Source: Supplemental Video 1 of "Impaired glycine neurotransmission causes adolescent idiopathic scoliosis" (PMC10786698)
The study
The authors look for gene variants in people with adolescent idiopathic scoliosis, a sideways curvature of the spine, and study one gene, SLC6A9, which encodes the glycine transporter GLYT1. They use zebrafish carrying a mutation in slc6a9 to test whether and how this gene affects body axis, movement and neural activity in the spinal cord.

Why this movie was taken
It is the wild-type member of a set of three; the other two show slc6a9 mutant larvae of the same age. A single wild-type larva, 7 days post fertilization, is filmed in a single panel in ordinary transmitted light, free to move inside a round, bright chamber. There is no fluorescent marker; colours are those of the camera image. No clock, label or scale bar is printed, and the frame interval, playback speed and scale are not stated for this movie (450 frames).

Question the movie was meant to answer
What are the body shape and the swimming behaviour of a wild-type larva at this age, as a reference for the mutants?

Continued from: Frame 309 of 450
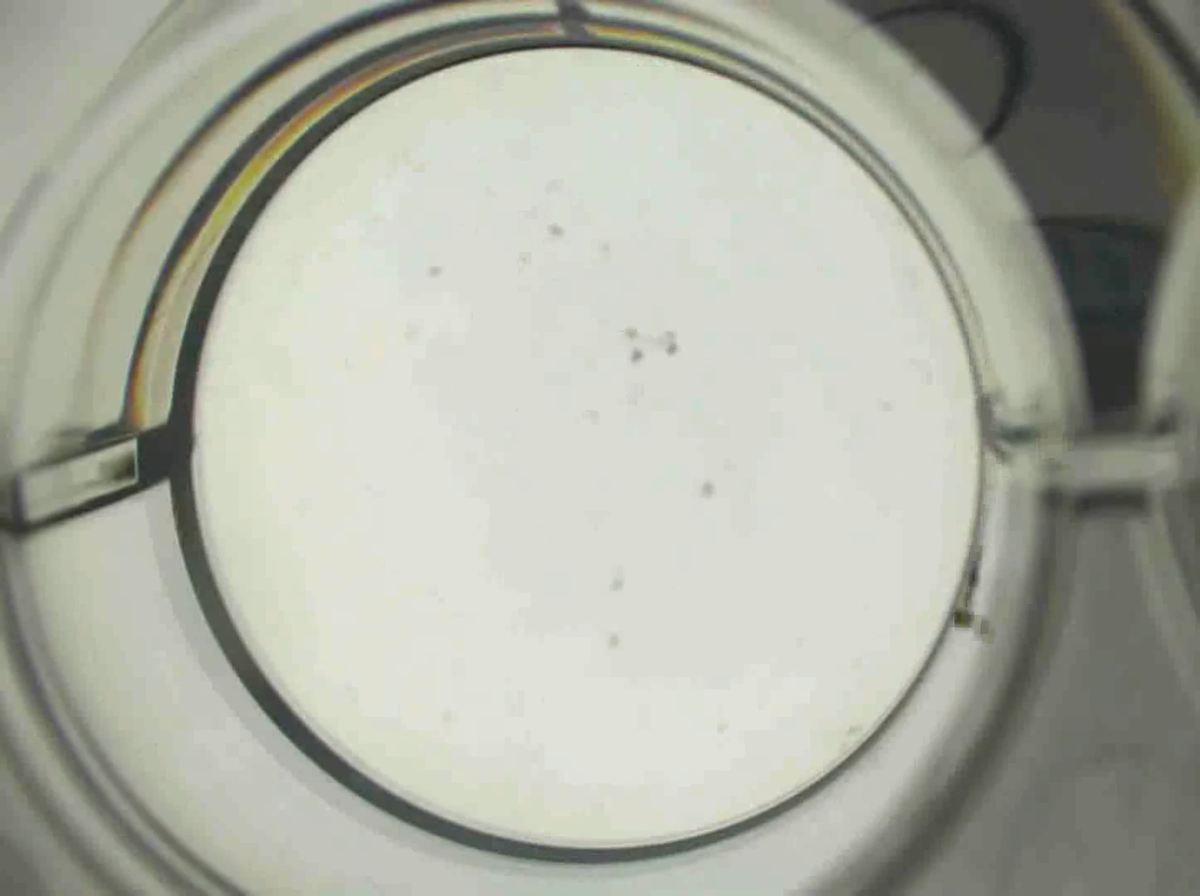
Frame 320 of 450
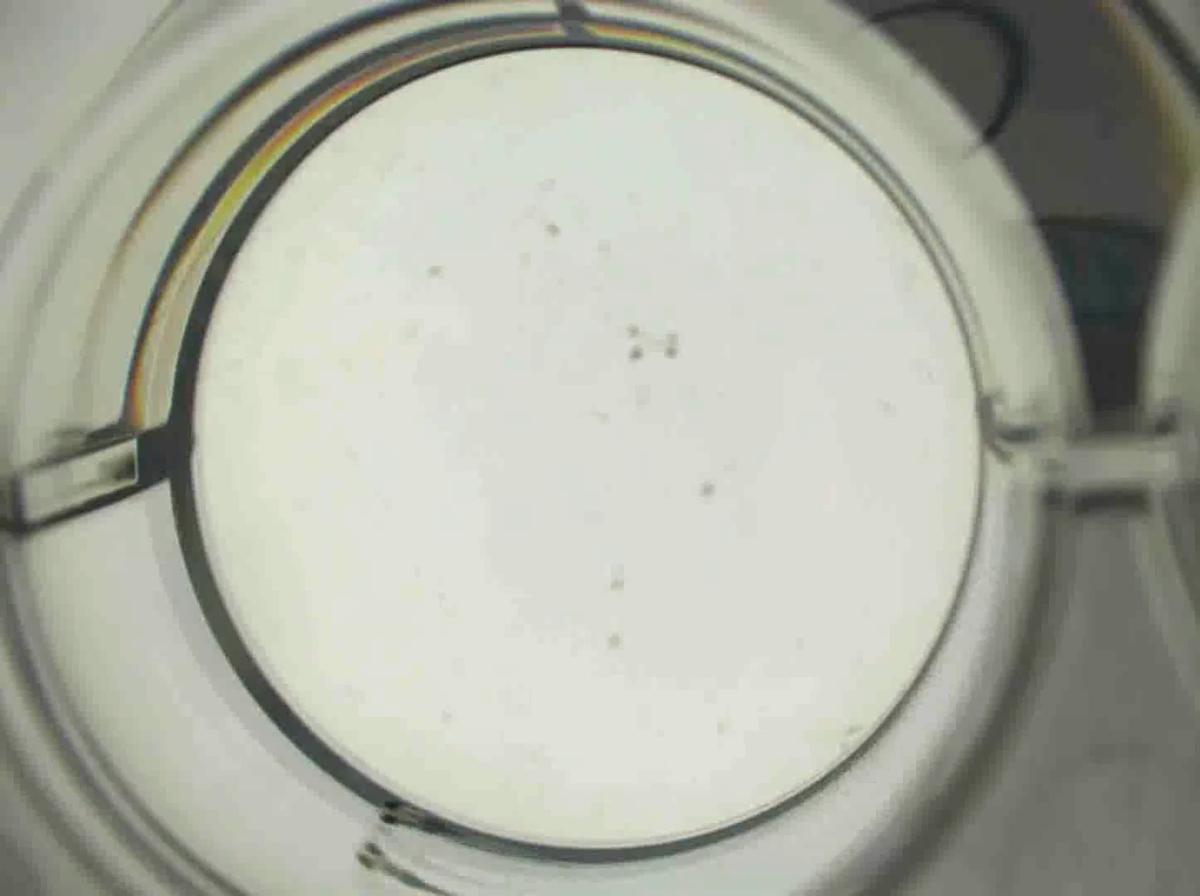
The spinal circuit drives two ordinary bouts and then the largest displacement so far. The larva advances a little over half a body length, holds still for about two frames, surges a similar distance, and holds still for about four. It then appears more than two body lengths farther along the wall in a single frame, somewhat beyond the strongest earlier swims. Floating particles show no matching jump, so a long gap in the recording is unlikely, though a skip of a few frames cannot be excluded. If time was not skipped, motor neurons probably fired in a stronger, faster burst, recruiting fast muscle that slower swims use less. The switch from rest suggests a sudden rise in descending drive. A startle response is possible, but no stimulus or initial sharp bend is seen.

The heading turns roughly 15 degrees with each smaller surge, hardly at all during the rests, and about 60 degrees over the burst, roughly matching the wall's curve, so this neither proves nor excludes active steering. The visible trunk is straight at both rests and after the burst, again without a persistent bend, although the wall obscures the tail.

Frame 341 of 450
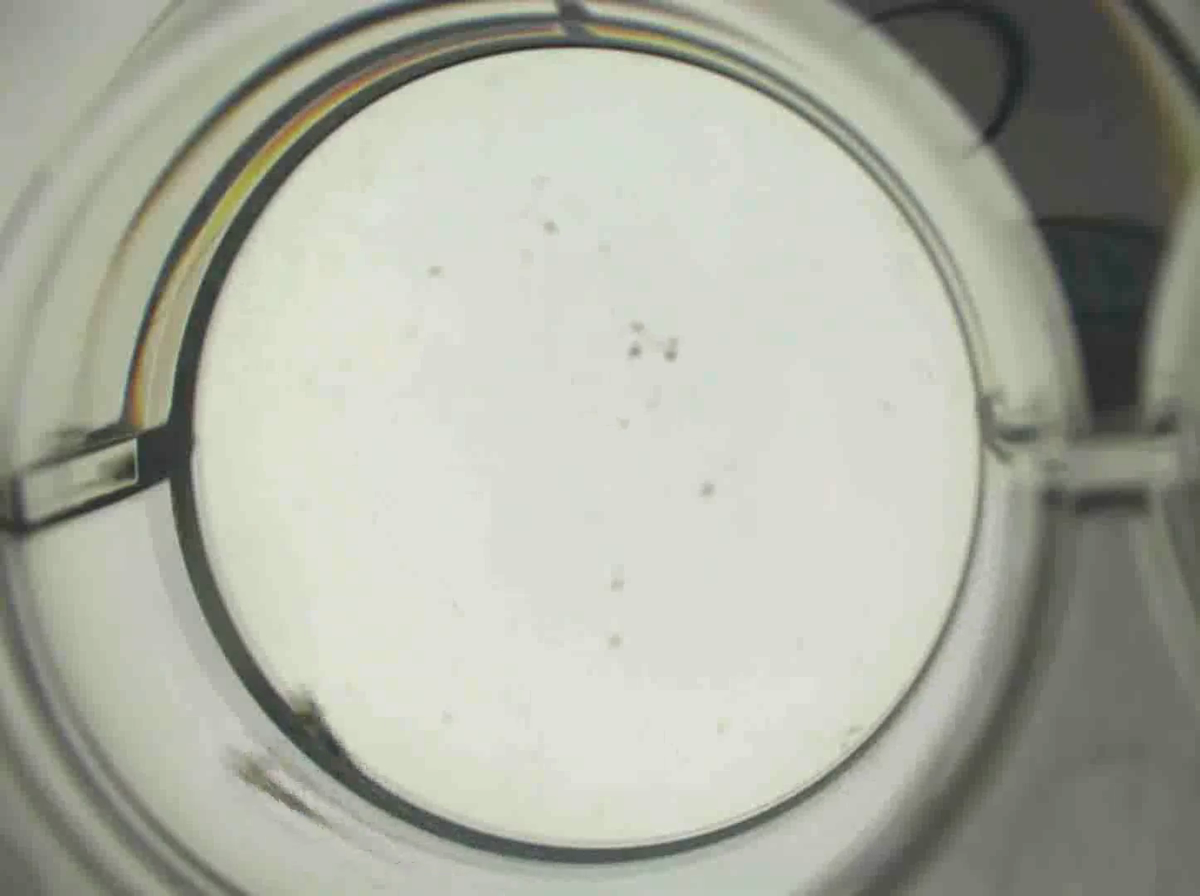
The spinal circuit falls almost silent after the powerful burst, then restarts gradually. The larva creeps forward about a tenth of a body length, probably as drag absorbs the last of the glide, and holds almost still near the wall. It then advances about 0.2, 0.3 and finally 0.6 of a body length per sampled step, with the head smeared in the current frame. This build-up contrasts with the abrupt earlier burst and suggests that descending drive rose in steps, first weak bouts using slow muscle and then a stronger one. The easy restart argues against lasting fatigue.

The heading barely shifts during the pause, then turns rightward roughly 30 degrees as propulsion returns. The wall's curve explains much of this, and the blur makes any excess uncertain. The visible trunk stays nearly straight during the pause and early restart, with both eyes upward, so axis and balance persist after the fastest swim. The current blur prevents a posture reading.

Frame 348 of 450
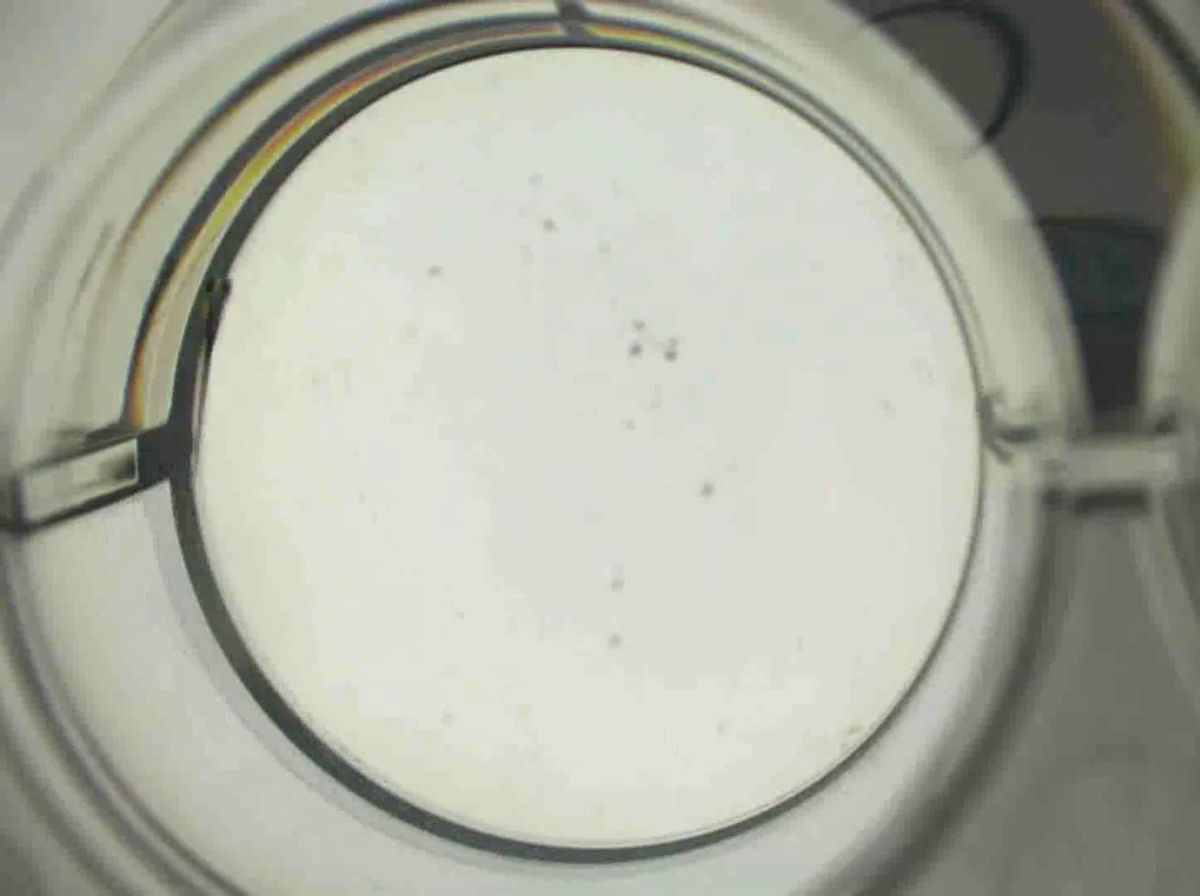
The spinal circuit returns to discrete bouts, producing three surges separated by two near-complete rests. The swim smeared in the last frame carries the larva about half a body length before it almost halts, so the stepped rise in drive I proposed did not lead into a sustained run. It then travels roughly one body length to the fitting, creeps slightly as the glide probably decays, holds still, and surges just over a body length past the fitting. The prompt stops suggest that motor neuron firing ends cleanly after each bout; the individual tail beats that would show left-right alternation remain unresolved.

The heading turns rightward roughly 15 to 20 degrees with each of the last two surges and only slightly during the rests, about what the wall's curve requires. Both eyes stay upward at the rests, and the visible trunk is nearly straight. The bowed tail appears mainly in the wall's reflection, so it is poor evidence of a fixed curve.

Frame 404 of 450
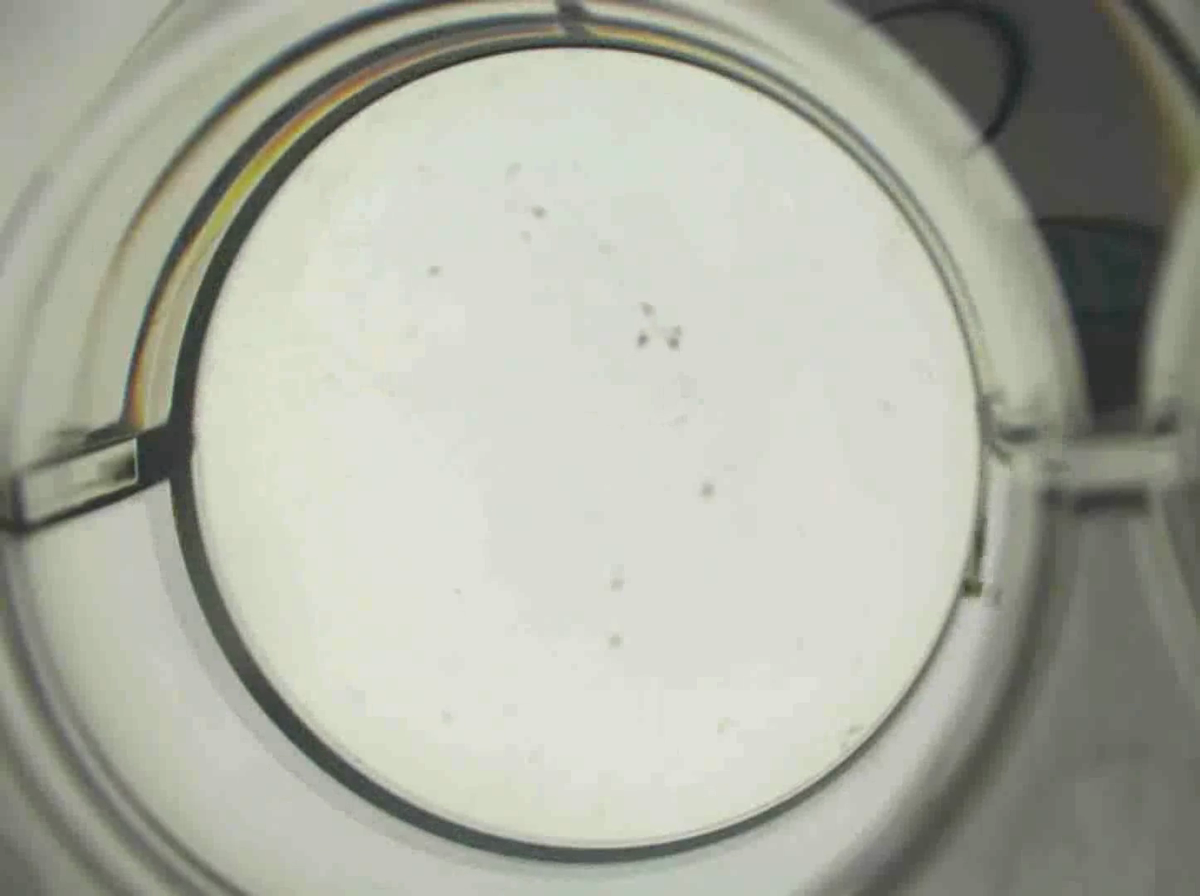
The spinal circuit carries the larva halfway around the chamber in the same direction, past two fittings, in about ten separate bouts. The surges cover from about a third to three-quarters of a body length, most of them 0.6 or more, and each is followed by a full stop. Most stops last two to five frames, and one, near the second fitting, lasts about eight. Descending drive therefore probably restarts the swimming rhythm each time from silence, and the time between bouts varies more than the distance they cover. Individual tail beats remain unresolved.

The heading turns rightward by about 180 degrees, as the wall's curve requires, so this stretch cannot separate active steering from wall guidance. The larva is at rest in the current frame, with its head fairly sharp and the visible trunk nearly straight. The wall obscures the tail, so this frame adds only limited evidence about body axis; repeated full bouts late in the recording again argue against fatigue.

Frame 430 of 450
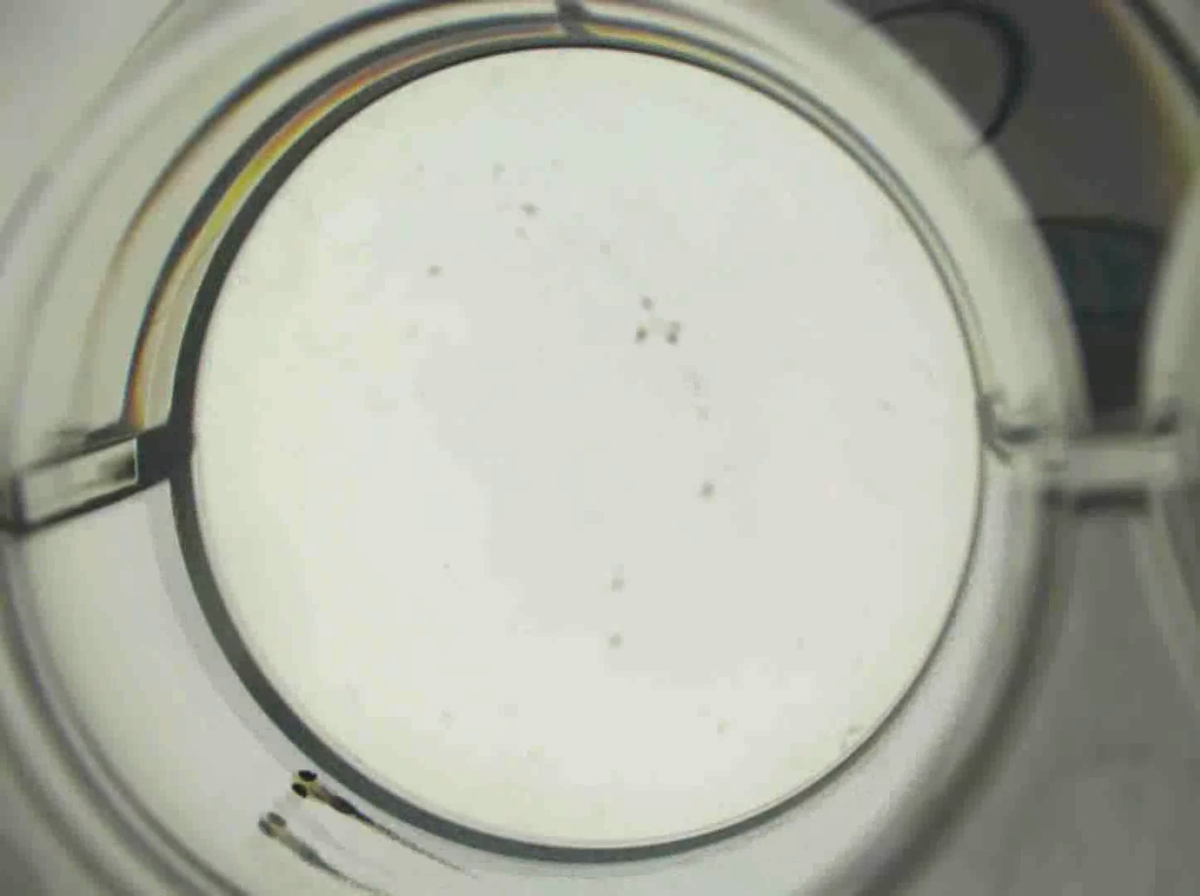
The spinal circuit shortens its rests and keeps renewing forward bouts, carrying the larva along the wall for roughly a third of the circumference and back into clear view. It makes about eight surges of roughly 0.4 to 0.6 body length, one every three frames or so, with only one or two frames of stillness after each. The surges are no larger than before, so the faster progress comes from bouts being started more often, as expected if descending neurons trigger the spinal rhythm more frequently. Individual tail beats remain unresolved.

The heading turns rightward by roughly 110 degrees, close to what the wall's curve requires, so this adds no evidence for active steering. The sharp current view shows the head, trunk and visible tail almost in line, with both eyes upward. This restores the posture reading lost in the last note: after repeated turns and fast swims, the wild-type axis still shows no persistent bend and dorsal-up balance is intact. The paired body is its reflection.

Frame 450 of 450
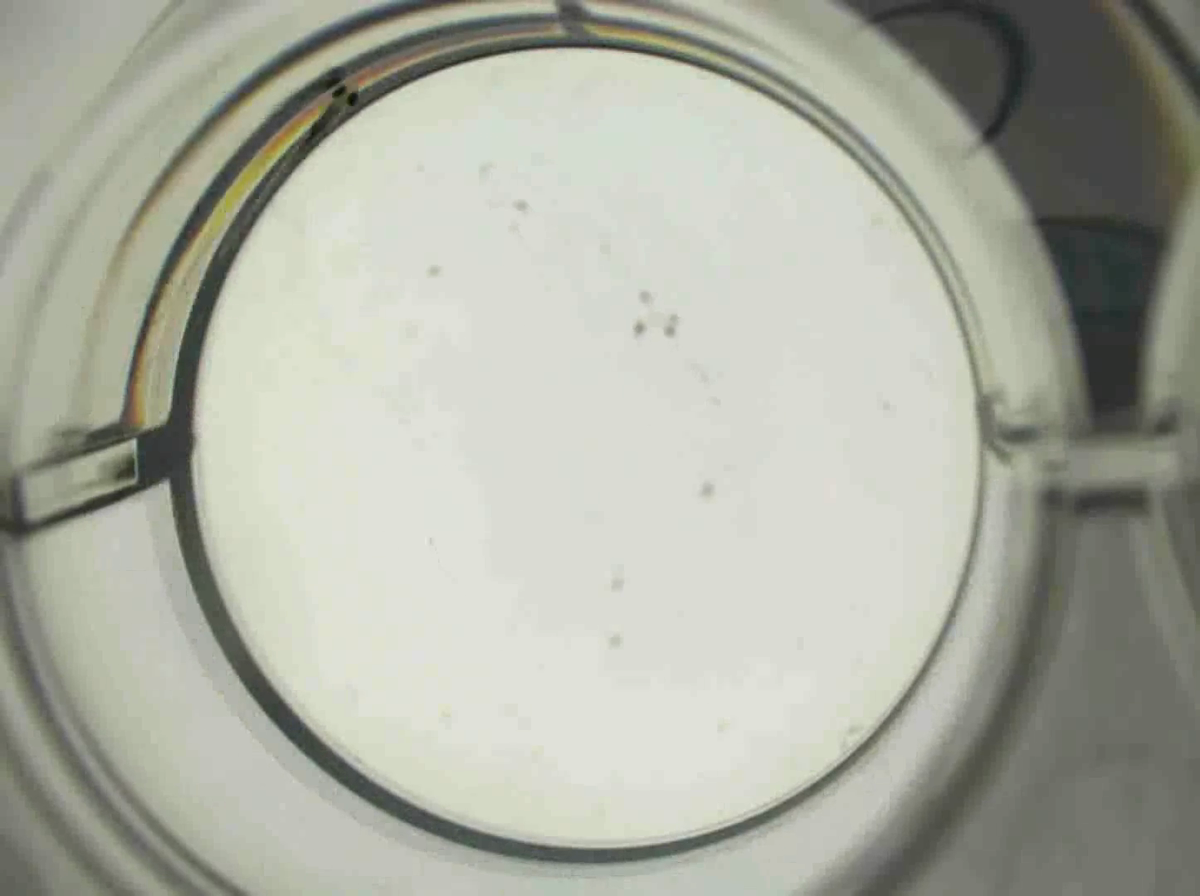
The spinal circuit ends the recording as it has worked for most of it, driving repeated forward bouts along the wall. The larva covers a little over a quarter of the circumference, past the fitting, in six surges of similar size, a little over half a body length each. They come every three or four frames with one to three frames of near-stillness between them. Descending drive therefore probably restarts the rhythm at short, regular intervals; individual tail beats remain unresolved.

The heading turns rightward by roughly 100 degrees in similar increments, matching the wall's curve, so active steering and wall guidance again cannot be separated. Before the fitting, the trunk and tail are nearly straight with both eyes upward; the wall now hides the tail.

The wild-type reference is therefore a straight axis that recovers after bends, stable balance, and discrete swim bouts with rests and occasional sharp turns. This is compatible with intact glycine clearance, but the movie does not measure glycine or left-right alternation.

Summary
A zebrafish larva swims because hindbrain commands switch on spinal circuits that bend the trunk left and right. In zebrafish generally, crossed glycinergic inhibition quiets one side while the other contracts, and GLYT1 clears the glycine.

This wild-type larva was straight and dorsal side up at frame 5, then mostly followed the wall. It swam throughout in discrete bouts, about one every four frames, each usually covering a third to one body length in one or two frames. Between bouts it slowed sharply or stopped, mostly for one to five frames, and for eight to ten at the longest (167–174, 322–331, 390–397). No long continuous run occurred; bouts came most often near the end (404–450).

A transient tail bend was probably caught at frame 185. By frame 241 the larva had left the wall, and its tail angled strongly rightward. One frame later it had turned about 90 degrees right and was nearly two body lengths away, straight again. At the wall it turned left and followed it in the opposite direction until 272, turned right in steps from rest, then swung about 105 degrees right within two frames (284–286) and resumed its first direction. Its largest displacement was a little over two body lengths in one frame (319–320). It then rested about ten frames, restarted and was still swimming in bouts at 450.

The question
The movie answers the question partly: clearly for visible body posture, less fully for swimming. The wild-type larva has a straight head-to-tail axis seen from above, recovers it after bends and holds itself dorsal side up (frames 5, 184, 242, 286, 430). It swims readily in bouts with short rests, turns sharply (86, 230, 242, 286), and shows no lasting fatigue. In the two mutant movies the larvae rest for much longer stretches and often hold the trunk bent while still, so the straight resting axis and short rests are the useful reference here.

The wall hides the tail in many frames, including 114, 320 and 450. Skeletal shape and dorsal-ventral curvature are not shown, and speed, beat frequency and left-right alternation cannot be measured. One larva gives no range, and nothing here measures glycine.

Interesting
Rightward preference. The larva circled rightward except for a leftward stretch (244–272), and its largest turns (230, 242, 286) were rightward. Wall-following sustains one direction, and larvae elsewhere chain turns to one side before switching (PMC4841782), so confidence in individual handedness is low. Repeated trials of many larvae in open arenas would test it; the camera's orientation should be checked for mirroring.

Burst from rest. The displacement of over two body lengths at 319–320 could reflect recruitment of fast motor neurons and muscle, or a startle. Swims of nearly two body lengths at 86 and 242 make it less exceptional. Floating particles did not jump, so a long time skip is unlikely, but a few frames could be missing. Confidence is moderate that it was a strong swim and low about its cause. High-speed video with controlled stimuli, then motor neuron calcium imaging, would help.

Regular bout spacing. About 110 bouts started a median of four frames apart, mostly three to five, and the lengths of successive intervals were not clearly related. This suggests that descending neurons restart swimming at fairly regular intervals, with occasional long pauses, rather than in slow waves of arousal. Confidence is moderate, because the frame interval is unknown and one recording is short. Long recordings with a known frame rate would test it, and imaging hindbrain neurons could seek the source.

